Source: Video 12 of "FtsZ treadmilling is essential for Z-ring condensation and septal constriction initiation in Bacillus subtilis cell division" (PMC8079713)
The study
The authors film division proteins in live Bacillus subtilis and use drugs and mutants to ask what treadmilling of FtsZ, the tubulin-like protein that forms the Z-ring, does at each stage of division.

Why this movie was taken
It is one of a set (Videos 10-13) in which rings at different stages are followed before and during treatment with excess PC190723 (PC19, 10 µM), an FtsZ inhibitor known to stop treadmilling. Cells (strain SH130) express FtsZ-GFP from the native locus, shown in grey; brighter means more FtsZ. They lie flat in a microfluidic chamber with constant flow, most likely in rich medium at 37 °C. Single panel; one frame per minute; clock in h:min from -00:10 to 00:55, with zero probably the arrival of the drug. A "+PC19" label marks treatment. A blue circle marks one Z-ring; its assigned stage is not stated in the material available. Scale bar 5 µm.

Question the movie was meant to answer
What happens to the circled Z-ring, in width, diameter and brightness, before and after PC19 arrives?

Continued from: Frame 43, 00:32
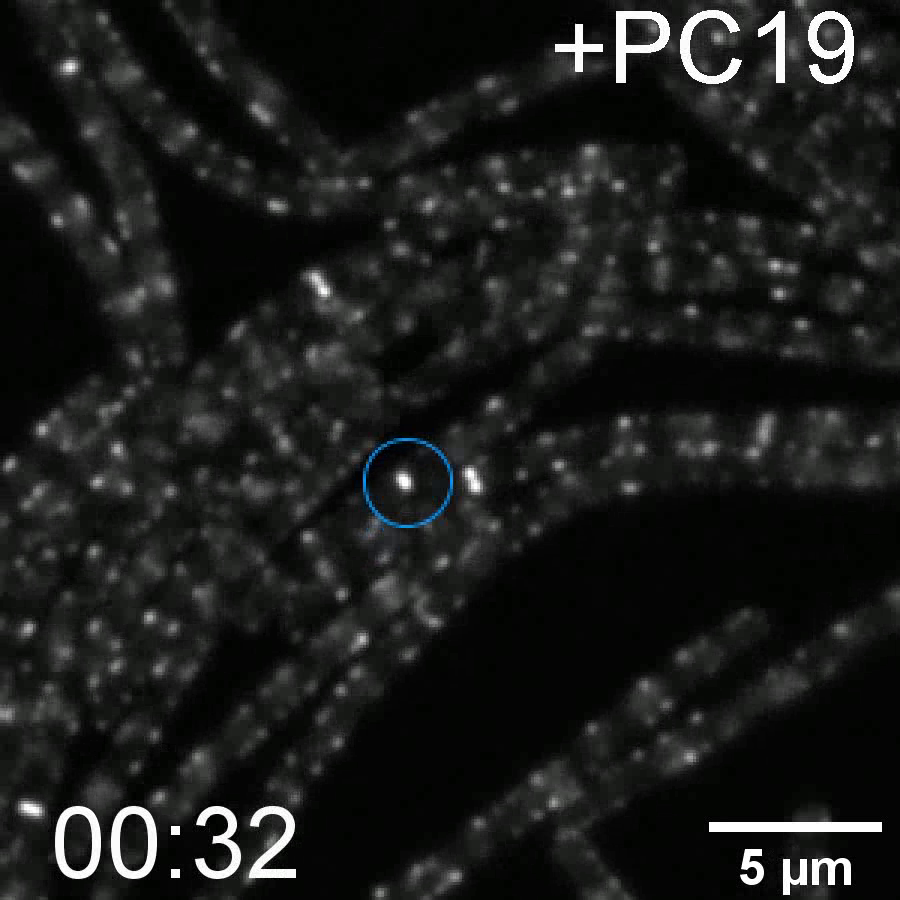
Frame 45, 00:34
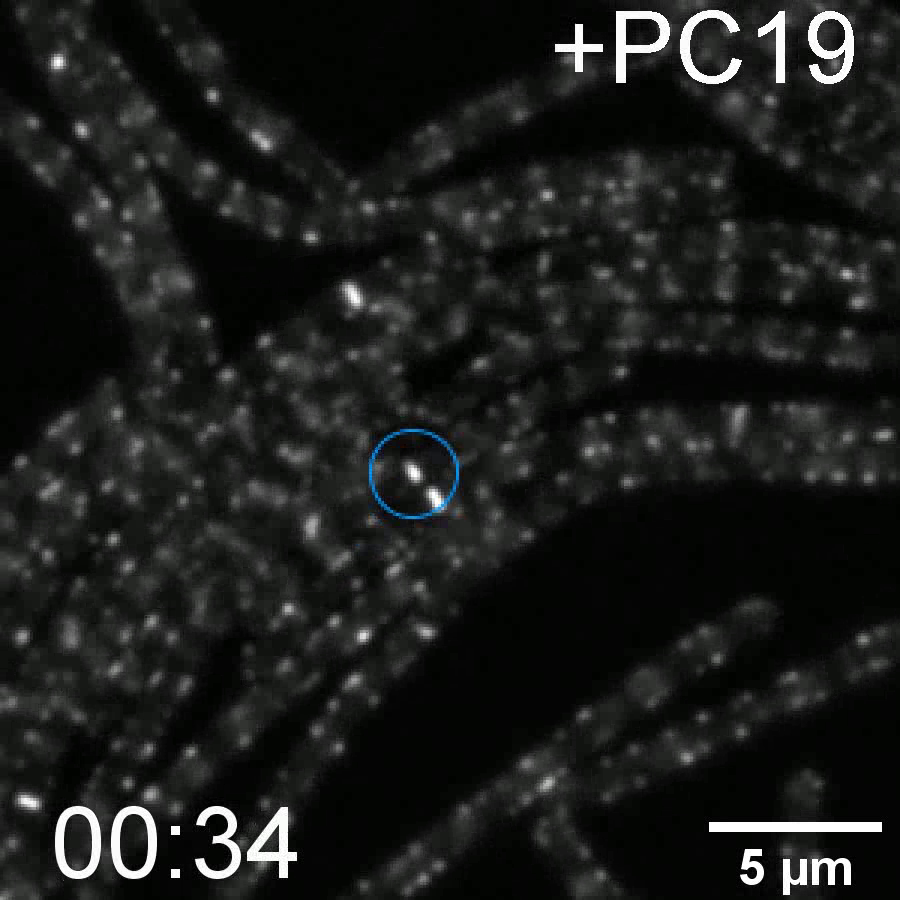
The circled septum stays at its late, nearly closed stage. Its FtsZ remains a compact, bright spot from 00:32 to 00:34, with small changes in outline no greater than frame-to-frame variation. No dispersal is visible, so the septum may still be slightly open, or its stabilised filaments are slow to come apart.

The second bright bar now inside the circle is the neighbouring filament's ring, not a new or split Z-ring. As the chains shift, the two rings come from about 2 to 1 µm apart, roughly one cell width, and lie side by side. Continued growth probably makes the filaments slide along each other, with flow possibly helping. The neighbour's bar looks somewhat shorter by 00:34, probably from constriction, though the crowding makes its ends harder to judge.

In the upper chain, two lobes merge again into a slightly shorter bar. It was about 0.9 µm long at 00:20 and is now nearer 0.7 µm, so slow constriction is likely even though single steps reverse. Scattered foci and the dim band farther along persist without forming a bright ring, so PC19 still blocks condensation.

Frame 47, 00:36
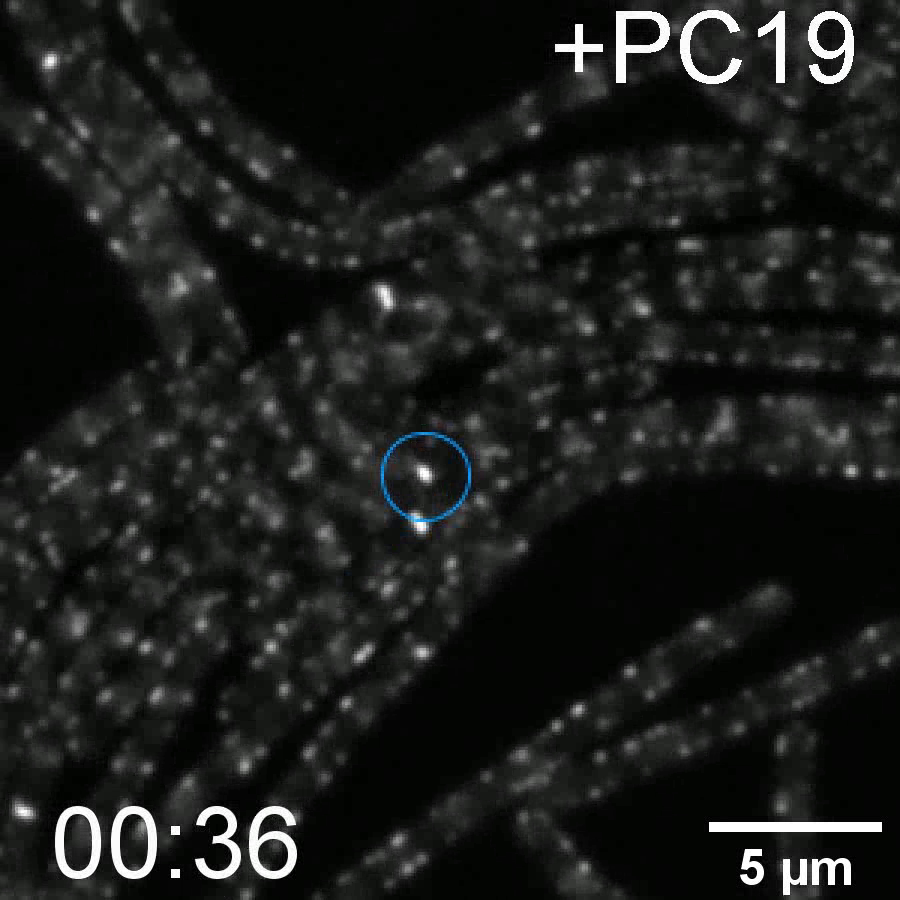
The circled septum is still at its last visible stage. Its FtsZ remains a compact, bright spot, perhaps marginally smaller, but the difference is within frame-to-frame variation. Any remaining closure is below the resolution limit, and FtsZ has not yet dispersed as it did from the uppermost-chain ring around 00:12–00:16, so completion cannot be called. The far-left ring is likewise held as a bright spot. The neighbouring filament's ring slides past, its separation growing from about 1 to 1.4 µm. Its independent movement confirms that it belongs to another cell.

The dim band farther along that filament holds its shape at 00:35, then splays into an irregular, forked patch by 00:36. If this is not just the filament rolling, the band's alignment was only metastable: bundled filaments without treadmilling probably lack the turnover that would pack them into a tight ring. The upper-chain ring keeps its short bar, with no clear further constriction. Elsewhere, FtsZ stays in scattered foci while the chains keep shifting, and no new bright ring condenses.

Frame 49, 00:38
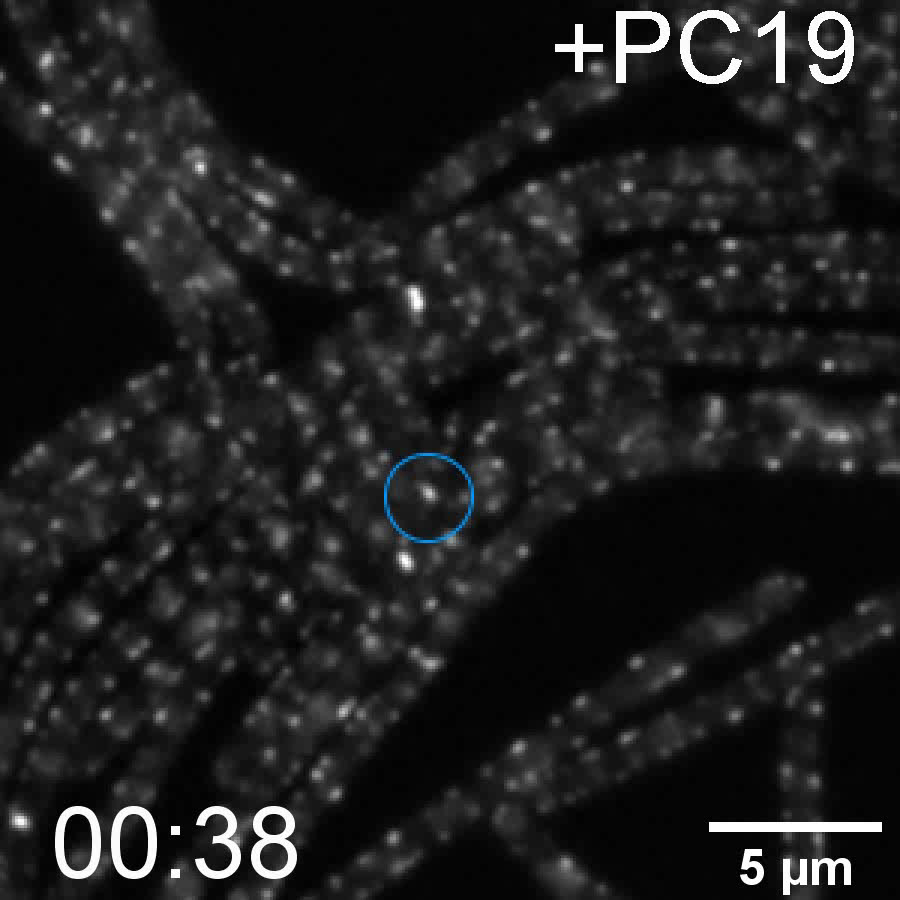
The circled septum has probably begun its last step, with FtsZ leaving a nearly closed ring about 38 minutes into PC19. Its FtsZ spot stays compact and bright through 00:37, then dims sharply by 00:38 without spreading along the cell. The neighbouring filament's ring and the upper-chain ring stay bright, so bleaching or a general loss of focus is unlikely, though a local tilt could contribute and one frame is not yet proof. Untreated late rings faded in the same way, which favours a closing septum over stabilised filaments that cannot come apart. FtsZ probably leaves as filaments lose subunits or fragment and detach, but its destination cannot be traced among the foci.

Farther along the neighbouring filament, the forked FtsZ patch shrinks to a short piece near one cell edge, while another patch beyond it becomes a brighter streak running mostly lengthwise. Drug-treated filaments can thus still cluster, but they do not form a condensed ring across the cell.

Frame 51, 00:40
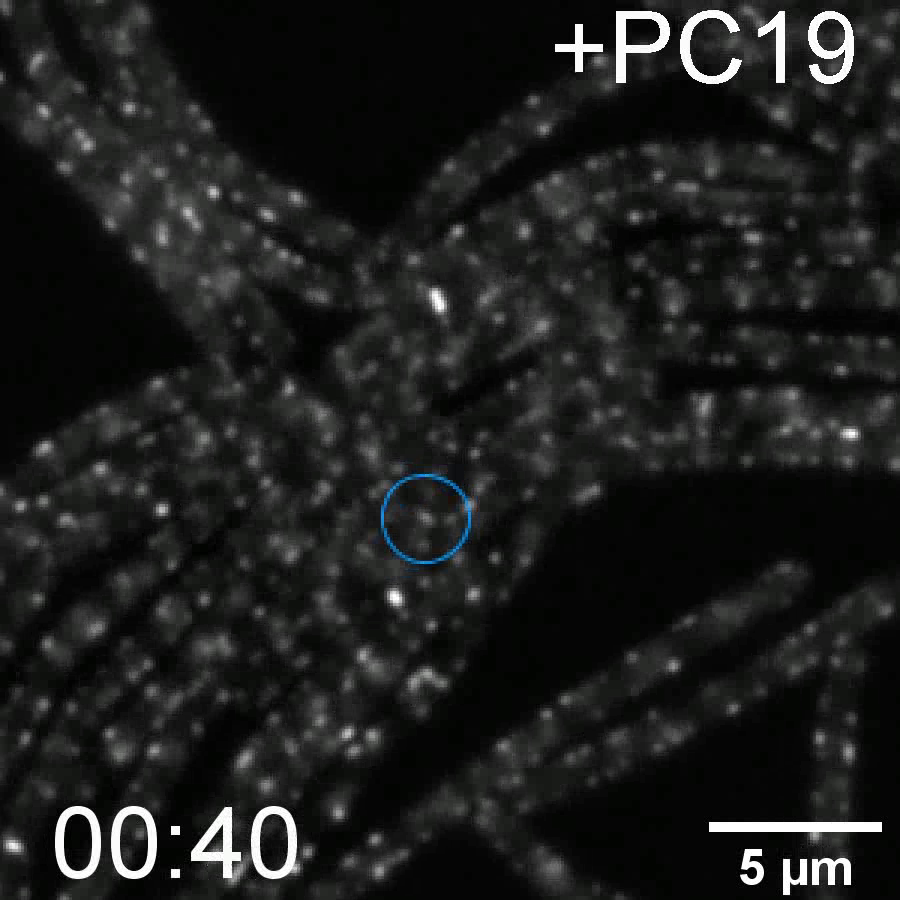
The circled ring's FtsZ keeps leaving the septum, so the drop at 00:38 was the start of disassembly rather than a one-frame tilt. Its compact spot dims again at 00:39, and by 00:40 it is barely brighter than the surrounding foci, without spreading along the cell. The far-left ring, which had also shrunk to a spot, dims over the same minutes to a faint, irregular patch. The neighbouring filament's ring and the upper-chain ring stay bright, which argues against bleaching or general defocus. Loss over two to three minutes resembles that of untreated late rings. Constriction has therefore probably run to completion without treadmilling, though without a membrane or wall marker, septum closure is inferred.

Less organised FtsZ keeps changing shape under PC19. Farther along the neighbouring filament, the short edge piece stretches into a dim, thin line across part of the cell, while the lengthwise streak collapses to a compact focus. In the filament below, a short bar becomes a hooked arch. Stabilised filaments probably bundle and bend locally, but none forms a bright, tight ring.

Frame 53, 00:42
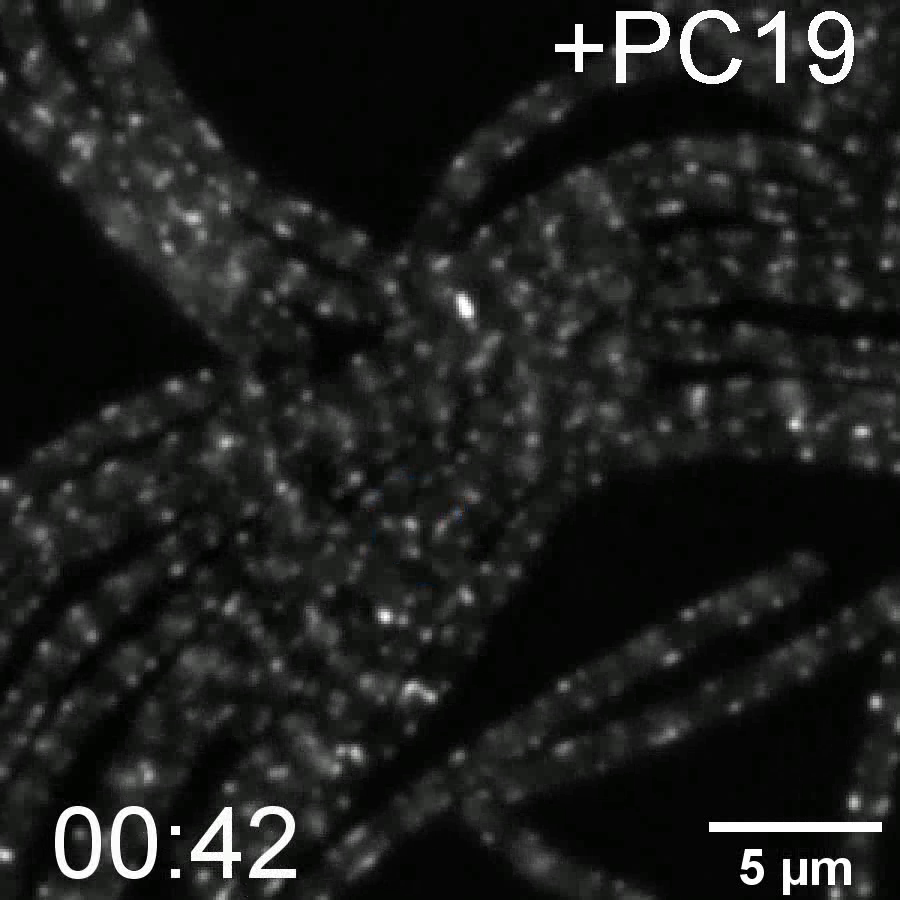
The circled septum no longer holds a recognisable concentration of FtsZ. By 00:41 its remnant cannot be told from the surrounding foci, and nothing re-forms there by 00:42. The authors also drop their marker at 00:41, so they probably count this ring as finished. Its loss looks lasting, which supports completed constriction without treadmilling, although septum closure itself is still inferred.

The neighbouring filament's ring now seems to be entering the same phase. Its bright short bar shrinks to a rounder spot and is dimmer by 00:42, while the upper-chain ring stays an intense bar. That argues against bleaching, but local tilt remains possible over so few frames.

Unringed FtsZ keeps reshaping: in the filament below, the arch flattens into a short wavy line. Farther along the neighbouring filament, the thin line shortens again and a nearby patch becomes a crosswise streak. Without treadmilling, these bundles probably bend and align only transiently; none condenses into a bright, tight ring.

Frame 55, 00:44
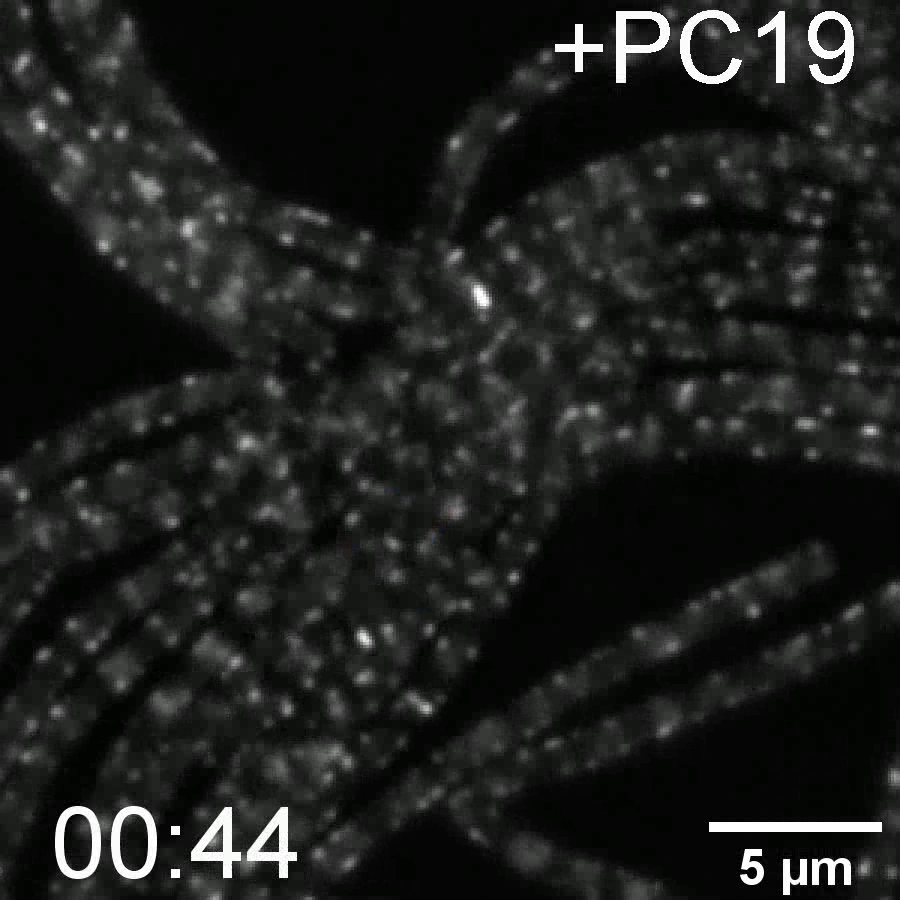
The neighbouring filament's Z-ring sits at a late, nearly closed stage and still holds FtsZ, but its amount is slowly falling. It looks slightly elongated again at 00:44, so its round outline at 00:42 was partly viewing angle. Its total signal nevertheless drifts down by about a fifth between 00:42 and 00:44, far more slowly than the circled ring's near-complete loss over a similar time. The bar was about 1 µm long when the drug arrived and is now close to the resolution limit, so constriction is far advanced. The upper-chain ring stays an intense bar, longer than these, so rings close at different paces under PC19.

At the formerly circled site only scattered foci remain, which strengthens the view that FtsZ's departure was lasting.

Unringed FtsZ keeps reshaping: the wavy line in the filament below shortens to an oblique piece, and a blurred streak beside the upper-chain ring thins into a dim line. Stabilised filaments probably bundle and bend locally, but still no new condensed ring forms.

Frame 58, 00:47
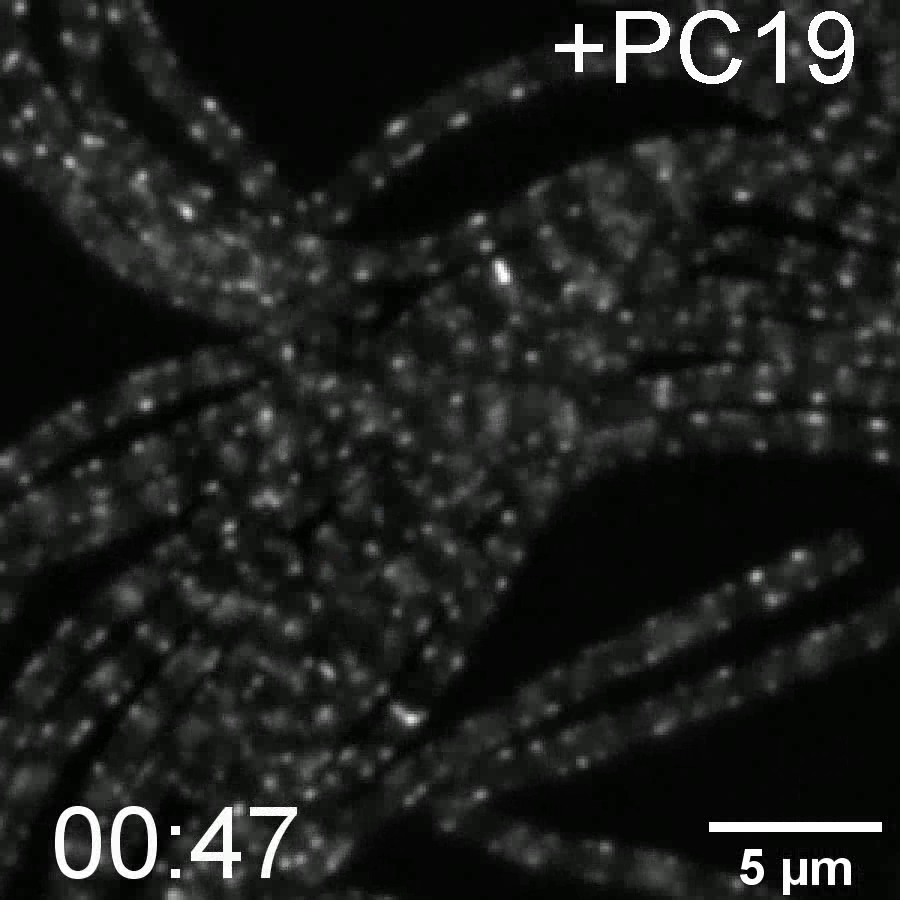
The neighbouring filament's Z-ring now loses its FtsZ. Its short bar is still bright at 00:44, is a clearly dimmer remnant at 00:45 and 00:46, and by 00:47 only ordinary foci remain in that area. This completes the slow decline since about 00:42. The final loss takes only two or three minutes, as at the circled septum, while the upper-chain ring stays an intense bar of about the same length. Bleaching is thus unlikely, and another advanced ring has probably finished under PC19, although closure is inferred and the crowded filaments are shifting.

In the filament below, the oblique FtsZ piece brightens and bends into a short arch, without becoming a straight, full band. Stabilised filaments probably bundle there, but condensation still fails. The chains slide and splay apart, probably through continued growth and flow, and nothing re-forms at the formerly circled site.

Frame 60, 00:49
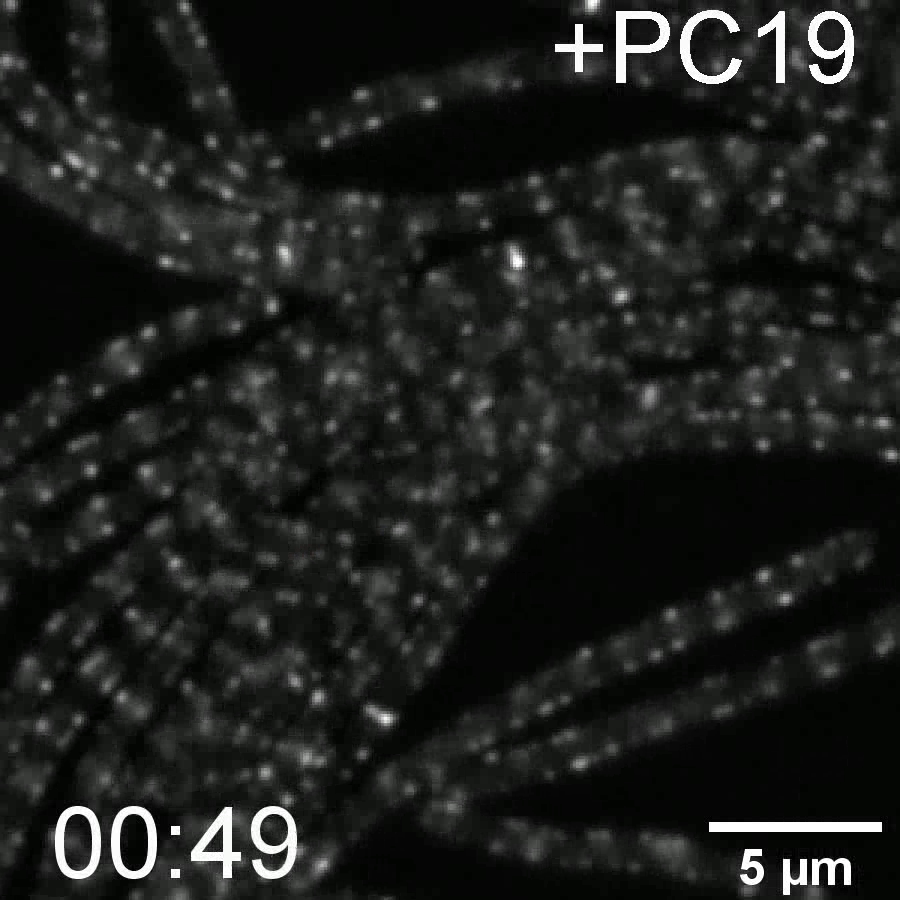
The upper-chain ring, the main condensed ring left in this area, is probably still constricting slowly. Its FtsZ bar looks a little shorter and less intense at 00:48 and 00:49 than at 00:47. The difference is close to frame-to-frame variation, but it extends a gradual decline from about 0.9 µm at 00:20 to roughly 0.6 µm now. It still outshines the surrounding foci and has not cleared as the finished rings did.

Unringed FtsZ keeps rearranging. In the filament below, the arch straightens by 00:48 into a short, unevenly bright oblique bar and keeps that form at 00:49. It has been reshaping about where a condensed ring came apart in the first ten minutes of drug. FtsZ left at an old ring site can thus re-bundle toward a band, though tilt of the filament could contribute and there is no sign of constriction. Where the chains at upper left overlap, a loose patch gives way to a brighter streak and then a short bar; with cells crossing there, this is not secure evidence of condensation. Scattered foci still dominate, so without treadmilling most FtsZ remains ungathered.

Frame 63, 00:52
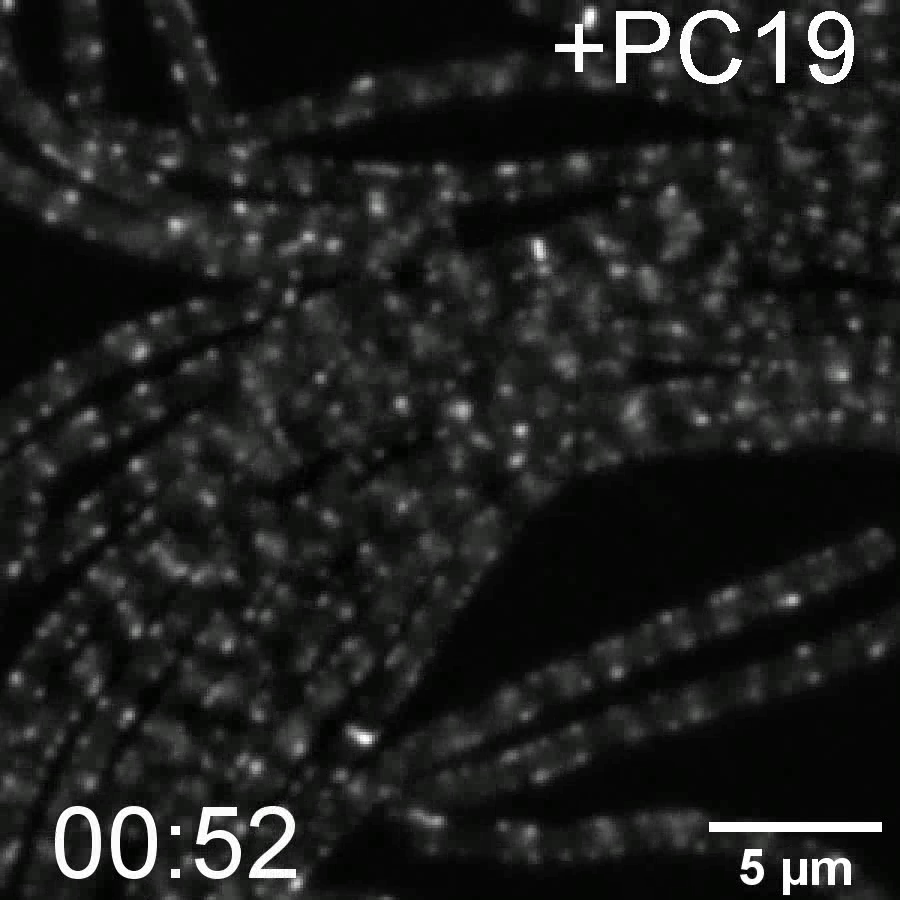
The upper-chain ring holds the shorter form it reached by 00:49. Its FtsZ remains a thin, intense bar of about 0.6 µm through 00:52, compared with about 1 µm when the drug arrived. With PC19 present for about 50 minutes, this ring constricts slowly and keeps its FtsZ, unlike those that cleared.

Outside such rings, FtsZ still assembles without maturing. The short bar where the upper-left chains overlap breaks into separate foci by 00:50 and does not re-form, so it was a passing alignment or overlap. The oblique bar in the filament below lasts longer, staying bright and becoming slightly more compact. Stabilised filaments probably bundle tightly there, but tilt could shorten it too, and earlier reshaping argues against calling this constriction. In the well-separated filaments at the colony edge, FtsZ sits in many foci along their length with no bright ring, as expected if growth continues while new Z-rings cannot condense.

